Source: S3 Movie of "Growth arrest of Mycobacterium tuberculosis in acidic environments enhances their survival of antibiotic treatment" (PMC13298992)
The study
The authors follow single cells of Mycobacterium tuberculosis by fluorescence microscopy to see how they grow in neutral and mildly acidic medium, and how this relates to antibiotic response.

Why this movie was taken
It is the acidic (pH 5.9) half of a pulse-chase pair; a separate movie shows pH 7.0. Wild-type CDC1551 bacteria were labelled along the whole cell body with the fluorescent D-amino acid HADA (shown green) for 24 h in standard 7H9 medium, washed, and loaded into a PDMS microfluidic device with flowing pH 5.9 7H9 medium at 37 °C. No drug is given. Cell wall made after labelling carries no HADA, so new growth is unlabelled. Single panel, widefield; HADA is merged with brightfield, which appears to be the blue channel. The paper gives viewing chambers 60 µm across and 0.8-0.9 µm high; the round outline is probably one. The methods state one image per hour for 120 h, but the file has about 140 frames and no printed clock, so exact timing is unsure. No scale bar is visible.

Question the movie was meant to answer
How does each bacterium's growth behave over several days in acidic medium, and how alike are the cells?

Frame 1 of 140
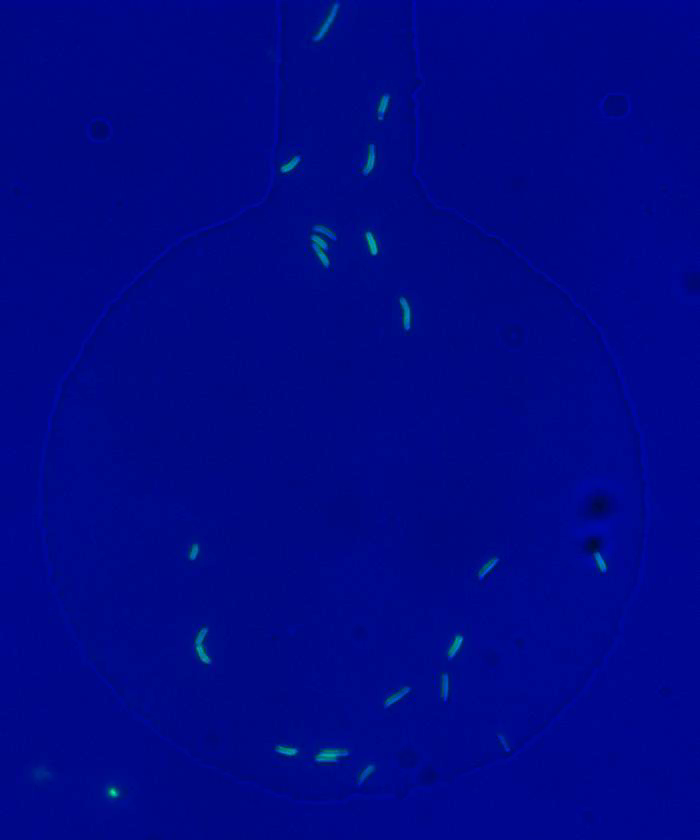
These *Mycobacterium tuberculosis* bacilli are at the start of the chase, when nearly all their wall is old wall laid down or remodelled during the HADA pulse. About twenty short rods lie singly or in small groups in the chamber and its inlet; if the round chamber is 60 µm wide, most are roughly 2-4 µm long. HADA runs along most cell bodies, with no clear dark tips, so little new wall is evident yet. Some cells are much dimmer, such as one beside the chamber edge, which may mean they incorporated less HADA during the pulse, though focus could contribute. One pair forms a V, probably sisters still joined after division.

From other work, mycobacteria insert peptidoglycan mainly near their poles rather than along the side wall, and enzymes that build and crosslink it can incorporate fluorescent D-amino acids. Growth should therefore add unlabelled ends to a retained HADA-marked segment, and division should share that segment between daughters. The flowing pH 5.9 medium approximates the mild acidity of a macrophage phagosome, which can slow *M. tuberculosis* growth. The chase will test whether each cell extends, at one pole or both, or stays fully labelled, and how much neighbours differ. One frame cannot yet separate growing from arrested cells.

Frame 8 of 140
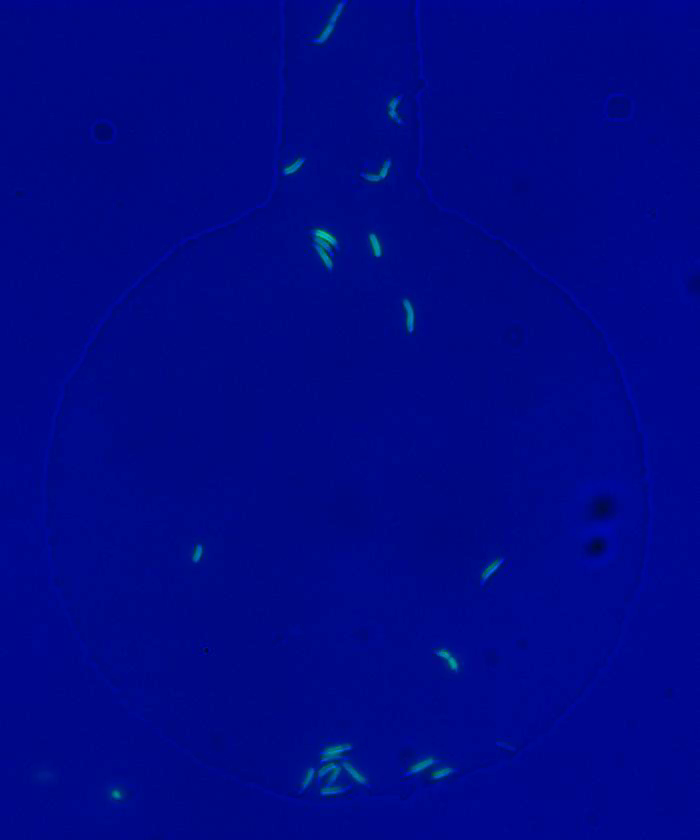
Several bacilli are separating into daughters, although few show clear elongation. Over roughly seven hours, if imaging was hourly, two inlet cells end as V-shaped pairs and one chamber cell, straight one frame earlier, is sharply kinked with a gap in HADA at the bend. In other mycobacteria, such "V-snapping" follows septum completion, when the outer wall layer joining the sisters breaks on one side and the other acts as a hinge. These cells probably finished septa begun before or early in the acid chase, so division alone does not show sustained growth at pH 5.9.

Other cells, including the curved rod near the chamber mouth and the short isolated cell, keep nearly the same length and show no clear unlabelled pole, so polar extension is slow or still below resolution. The dim edge cell remains dim. *M. tuberculosis* lacks flagella, so the cells gathering opposite the inlet were probably carried by flow; the larger cluster is mostly relocation rather than proliferation.

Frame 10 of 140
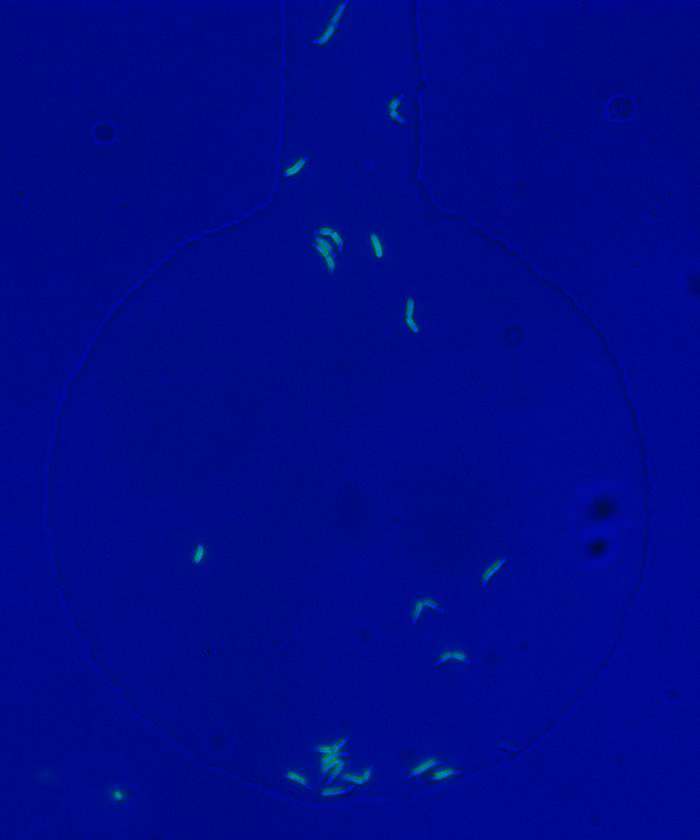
More bacilli are completing division. The curved rod near the chamber mouth bends at one point by the next frame, then shows a sharp kink with a HADA gap there. Its abrupt bend with little change in overall length fits V-snapping at an already built septum. A rod in the far cluster also becomes V-shaped, and bends in the mouth group suggest another separation. These events show acid-exposed cells can finish cytokinesis, but still not how much growth follows.

A V-shaped pair vanishes from the inlet as a similar one appears in the chamber, so flow probably carried it in; the kinked chamber pair rotates yet stays joined. Both imply that a flexible wall connection outlasts septum splitting.

In the chamber pairs, the outer ends now extend slightly beyond HADA, perhaps the first new wall at old poles, although focus or channel offset could mimic this. The short isolated cell shows neither division nor clear elongation.

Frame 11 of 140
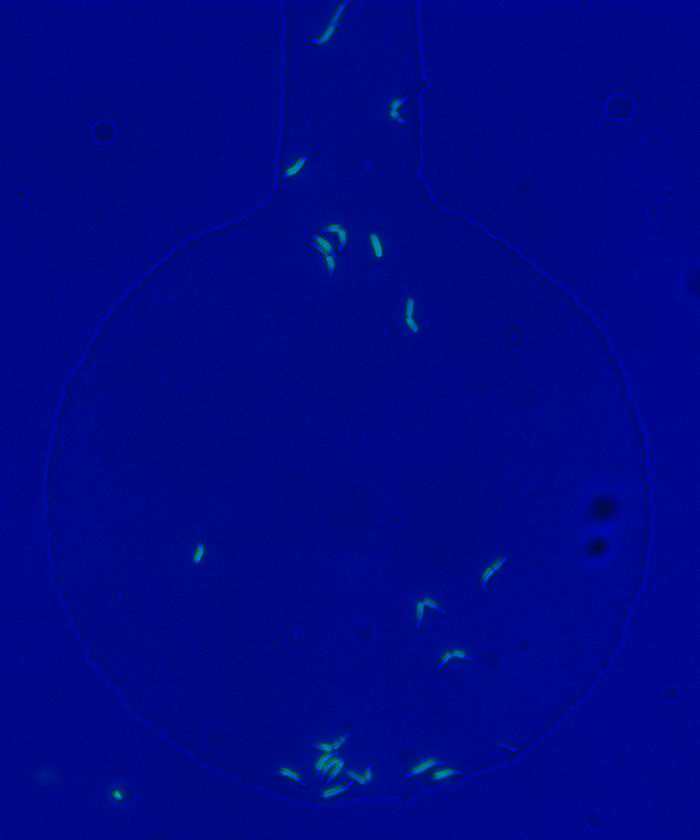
The bacilli differ in how much new wall they have made, and the difference now shows between neighbours. In the inlet V-shaped pair and the two chamber pairs, both arms end in unlabelled tips beyond the HADA segment. The kinked rod just inside the mouth and the straight rod beside it stay labelled nearly end to end. Focus shifted between these frames, so the sharper tips are not an hour's growth. But the tips persist through that shift and point in different directions within each pair, which a simple channel offset would not produce. This strengthens the case for early growth at pH 5.9.

Those outer ends are the old poles, so sisters probably extend there first, while their newly made poles at the hinge have little visible growth; in other mycobacteria the old pole likewise often leads.

In the mouth group, the outermost rod, only curved one frame earlier, folds to about a right angle with a HADA gap at the bend, so another pair of sisters has probably snapped apart while staying hinged. The far cluster shows no clear new division. The short isolated cell changes by no more than about 0.1 µm.

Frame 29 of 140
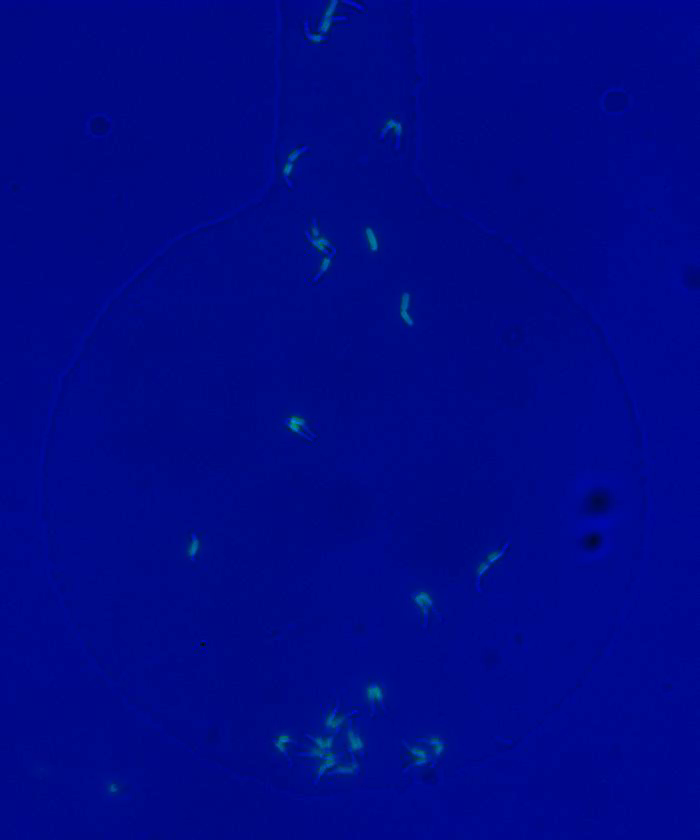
Most of these bacilli are now clearly growing at pH 5.9, and old-pole extension dominates in the joined sisters. Over roughly 18 hours, if imaging was hourly, the unlabelled outer arms lengthen steadily while HADA stays in compact segments beside the hinge. Little new wall appears at the new poles there, supporting the earlier old-pole reading. The two straight rods by the far cluster kink and then fold, adding two separations.

Many V-shaped pairs close until the sisters lie nearly parallel, probably because the remaining wall hinge keeps pulling their new poles together; one chamber pair stays almost straight despite growing at both outer ends. Two V-shaped pairs travel without coming apart, probably carried by flow: the one formed in the mouth group moves to mid-chamber and a chamber pair joins the far cluster. The hinge is therefore strong enough to keep sisters together for many hours.

The short isolated cell is growing too. It lengthens from about 2 to 3 µm, roughly twice its starting length, while its HADA block stays near 1.5 µm, so new wall is being added at both ends in similar amounts.

In contrast, the straight rod and kinked pair near the mouth stay labelled end to end. Sharing the same flow, they probably differ in physiological state, and completing division clearly did not ensure growth. The final HADA dimming is mostly defocus.

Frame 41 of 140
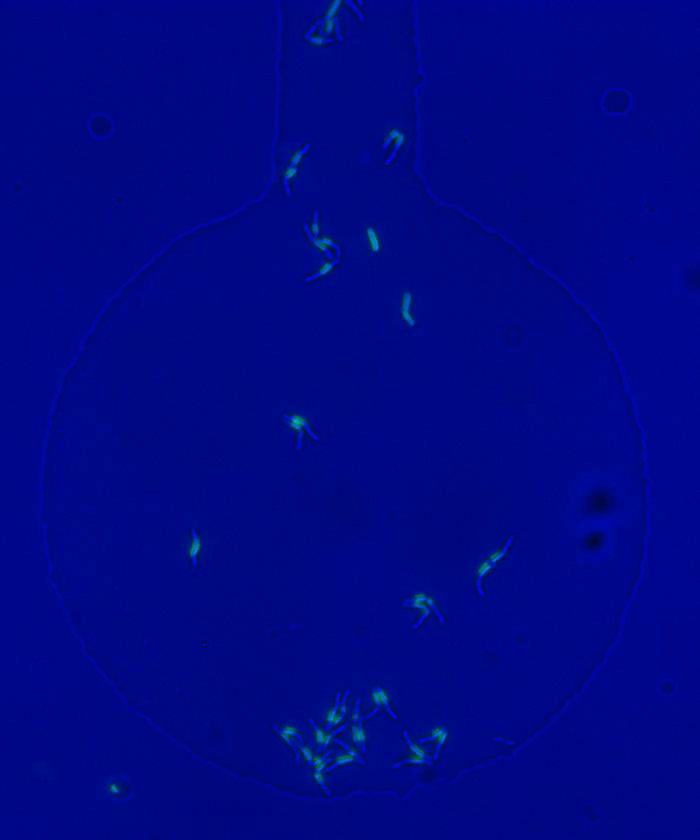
The growing bacilli keep adding wall at their old poles, and over roughly 12 hours some new poles have probably joined in. The V-shaped pair mid-chamber and the pairs nearer the far cluster now show short unlabelled stubs on the hinge side of HADA, opposite longer unlabelled arms. Sharper focus helps reveal them, but the stubs strengthen over several frames. The sisters therefore seem to grow at both ends but asymmetrically, with the old pole starting first. The isolated cell's two tips are also longer, about 1 µm each, so it has grown almost equally at both poles, unlike the joined sisters.

As stubs appear, several folded pairs splay open again. This weakens the earlier idea of steady hinge pulling; new poles growing against each other, or a loosening wall link, could spread the arms.

The straight rod and kinked pair near the mouth still carry HADA end to end without clear lengthening, so their non-growth looks sustained. No new division is clear, so current growth is mainly elongation.

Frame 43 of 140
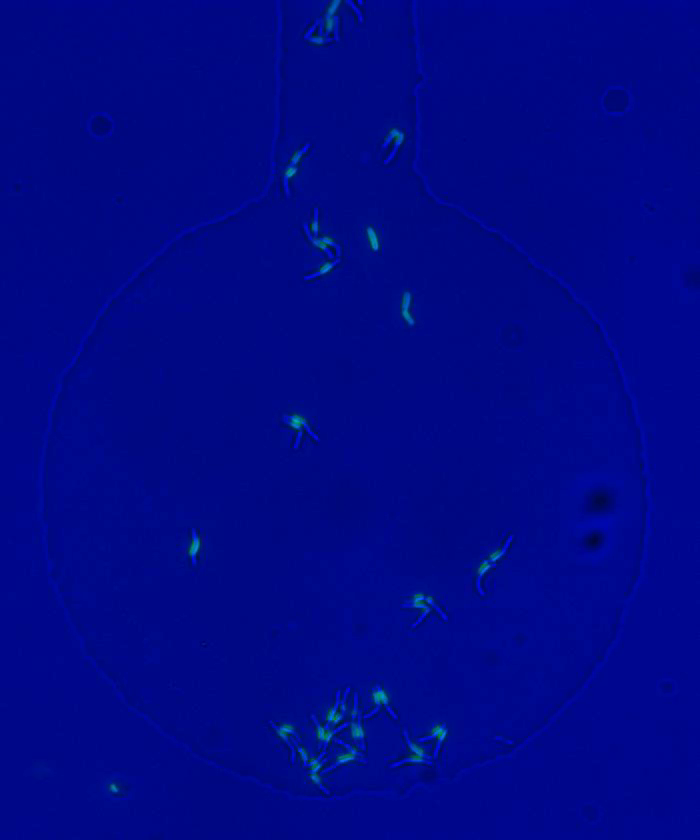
The bacilli make little visible progress here, as expected for a slow grower over roughly two hours. The growing cells show at most a slight further lengthening of their unlabelled old-pole arms, clearest in the V-shaped group just before the far cluster, and no new separation is evident. Within the far cluster, cells shift slightly relative to one another, probably because lengthening arms push on neighbours, although flow could also nudge them.

HADA segments stay in place and do not spread into the new arms, so the old wall appears to persist as a stable block while new material is added beyond it. The straight rod and kinked pair near the mouth remain labelled end to end at the same length. Their small brightness and sharpness changes are within focus flicker. HADA retention shows that they have not built detectable new poles, but cannot tell whether they are dormant, very slow or dead.

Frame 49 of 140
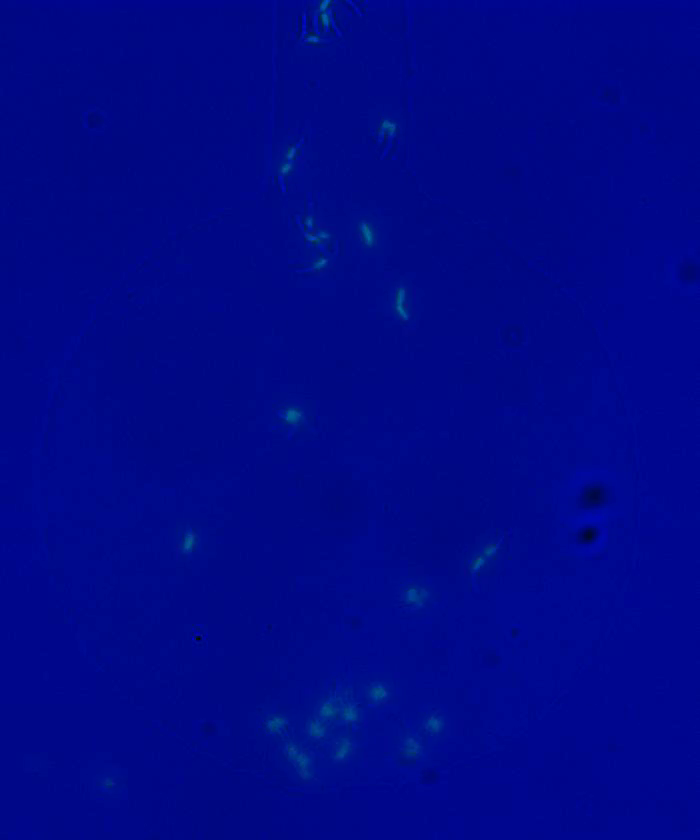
The bacilli show little resolvable growth over roughly six hours, if imaging was hourly. Until the last frame, the growing sisters keep their unlabelled arms with at most slight lengthening, and no pair newly separates. Even in favourable medium *M. tuberculosis* takes most of a day to double, so growth at pH 5.9, split among several poles, may add only a few tenths of a micrometre per pole in this time. This pause therefore need not mean growth arrest.

The sudden fading of arms and HADA in the last frame is not lysis or wall loss: the chamber wall blurs too, so focus was lost. HADA segments keep their arrangement, so the cells stayed in place.

The straight rod and kinked pair near the mouth remain fully labelled without lengthening. The dim cell at the chamber edge also stays short until focus is lost; it was perhaps already making little wall during the pulse, but its weak HADA makes new growth hard to judge.

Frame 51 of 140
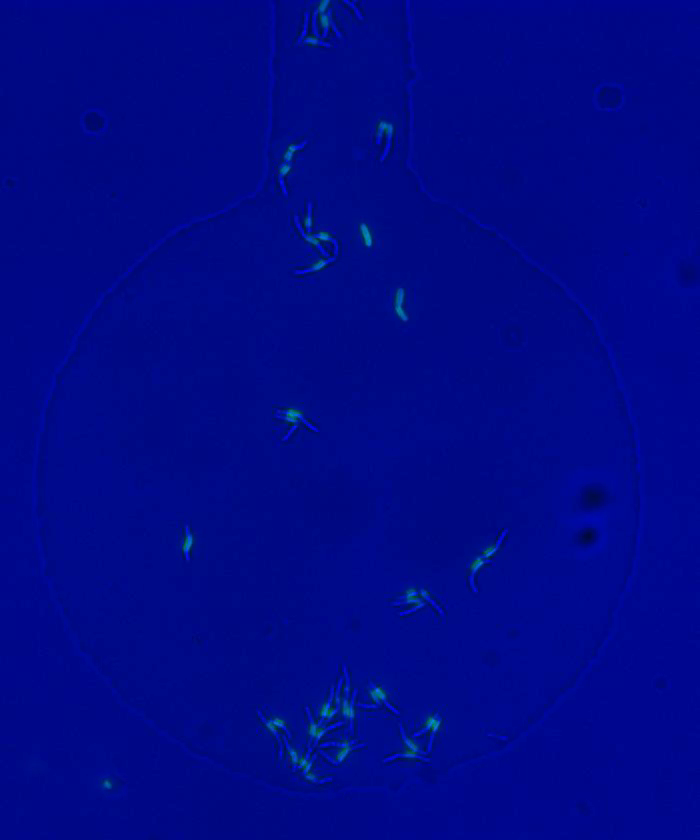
The growing bacilli came through the focus loss intact, and most of the wall in many of them now appears to be new. When focus returns, the HADA segments sit where they were and the unlabelled arms reappear at once, so their sudden sharpness is not two hours of growth. If the chamber is 60 µm wide, many old-pole arms are about 2-3 µm long, against HADA segments of roughly 1-1.5 µm. In the mouth group one long arm curves sharply, probably bent as it lengthened against a neighbour or a remaining attachment.

The isolated cell carries about 1 µm of new wall at each end of a 1.5 µm HADA block, so it too is now more new wall than old. The straight rod and kinked pair stay sharply labelled end to end, so blur was not hiding new poles there. No new separation is evident.

The dim cell lies just inside the chamber wall, in the same medium as the others, and is still about 2 µm long. Its HADA has almost gone although it has not lengthened, so fading of an already weak label, not dilution by growth, probably explains the loss.

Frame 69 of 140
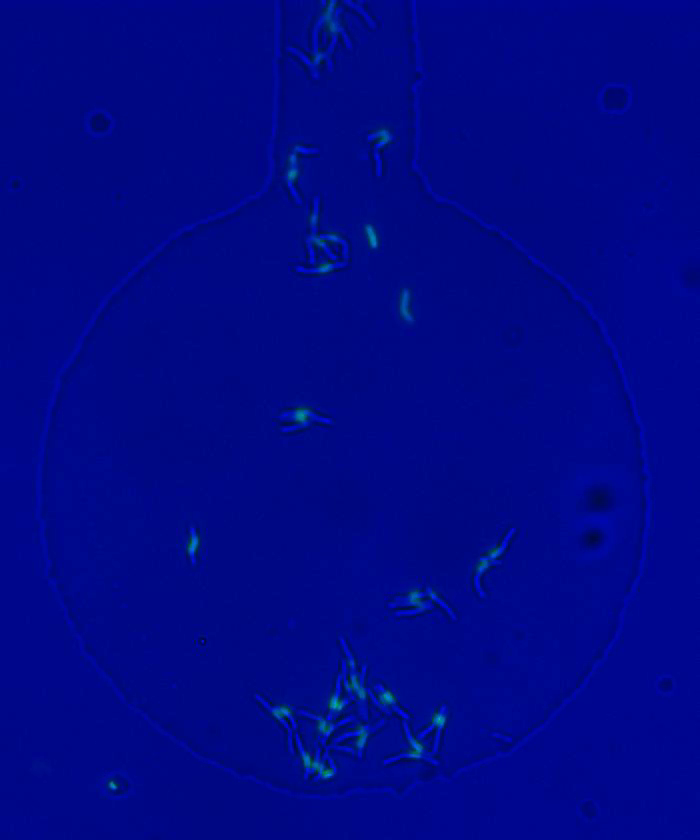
Growing bacilli are still elongating slowly at pH 5.9, and a few may now be completing a division whose new wall was made in acid. Over roughly 18 hours, if imaging was hourly, unlabelled arms gain only a few tenths of a micrometre in the pair that stayed nearly straight and somewhat more in the group before the far cluster. In the inlet pair beside the mouth, one unlabelled arm suddenly angles away near the edge of HADA and stays bent; the opposite inlet pair and curved mouth arm later develop sharp corners too. V-snapping could explain these bends and would leave some daughters almost HADA-free, but pushing or flow remains possible.

In the straight pair, an unlabelled stub projects sideways at the junction, supporting new-pole growth with sisters slipping past each other. Lengthening arms probably help push the far cluster's outermost cell outward.

The isolated cell stays at about 3.6-3.7 µm without dividing. Having more than doubled its starting length, it has now nearly stopped elongating, so growth and division are not tightly tied in this cell. The straight rod and kinked pair remain fully labelled and no longer; the pair's softened bend may be focus.

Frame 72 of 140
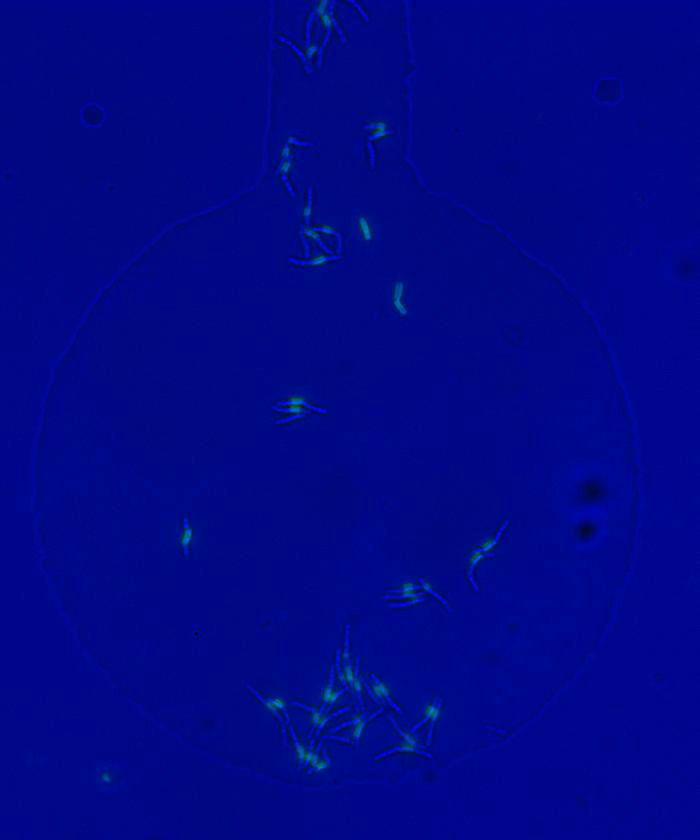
The growing bacilli add no resolvable new wall over these roughly three hours, but cells in the far cluster rearrange. In the last step, its outermost unlabelled arm swings by about a micrometre, and two unlabelled ends that met at a corner on the cluster's flank now slip past each other. The abruptness suggests release of strain stored as arms lengthened against neighbours, or the breaking of a remaining wall link; flow could also contribute, and no new septum is evident.

Sharper focus in that step resolves HADA in the mid-chamber group as two segments side by side, each continuous with unlabelled arms. This fits sisters that each inherited a block of old wall and have since grown beyond it.

The kinked pair again shows a sharp bend with a HADA gap, so its earlier softening was focus, not a change in the hinge. This pair and the straight rod still show no new poles, so the contrast with their growing neighbours holds.

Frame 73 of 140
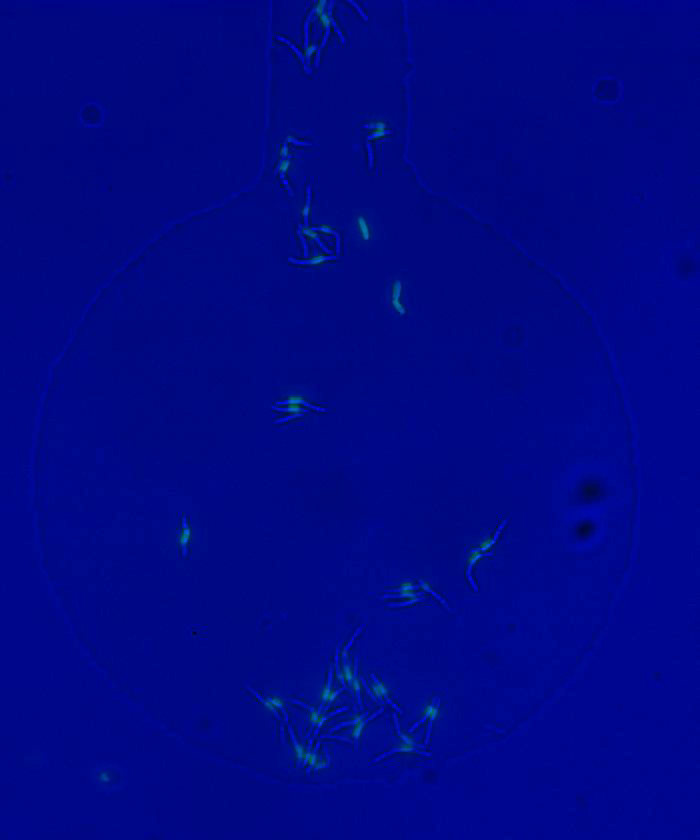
In the far cluster, the outermost unlabelled arm swings again. Over about one hour, if imaging was hourly, its tip moves sideways by just over a micrometre relative to its base, turning roughly 25-30° without clearly lengthening. The arm pivots near the faint HADA at its base, so this is movement at a bend or junction, not polar growth. A second swing so soon after the first suggests a flexible attachment there. That could be the remaining wall hinge after a septum split in wall made mostly at pH 5.9, or simply a cell shifting as flow and crowded neighbours push on it. If the bend persists, division becomes more likely; if the arm swings back, flow becomes more likely.

The other growing bacilli keep their arms and HADA blocks with no resolvable lengthening, as expected over one hour. The straight rod and kinked pair remain labelled end to end; their small displacement is shared by the whole field.

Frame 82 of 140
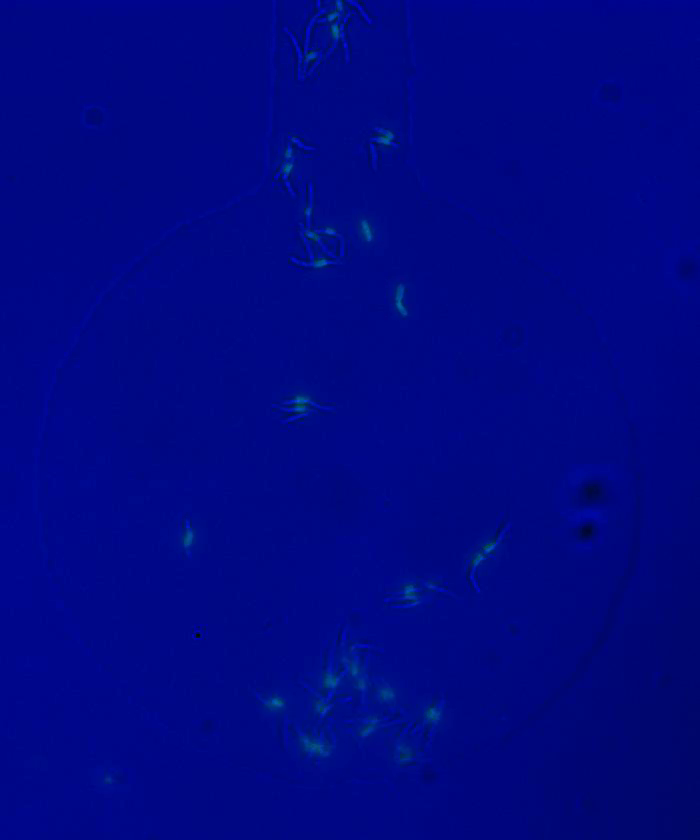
The far cluster's outermost unlabelled arm probably marks a completed division in wall made at pH 5.9. It keeps turning the same way, by roughly 50-60° over about six hours if imaging was hourly, then stays nearly at right angles to its earlier direction. It does not swing back, which favours a split septum with a remaining hinge over passing flow, though no septum was seen. In other mycobacteria the initial snap takes milliseconds, about 10 ms in *M. smegmatis* [PMC4999543], so this gradual turning probably reflects a flexible hinge being pushed by growing neighbours.

A neighbouring long unlabelled arm then slides outward past that joint by about 1.5 µm in a single step, too far for an hour's growth, so crowded cells are also slipping along one another. In the group just before the cluster, the outer arm also pivots by about 15-20° late in the interval, and a V-shaped pair at the cluster's flank shifts. These fit crowding, flow or a loosening link between cells.

Elongation remains barely resolvable, and the straight rod and kinked pair stay labelled end to end. The final fading, worst in the far cluster, is defocus, so it is not evidence of death or HADA loss.

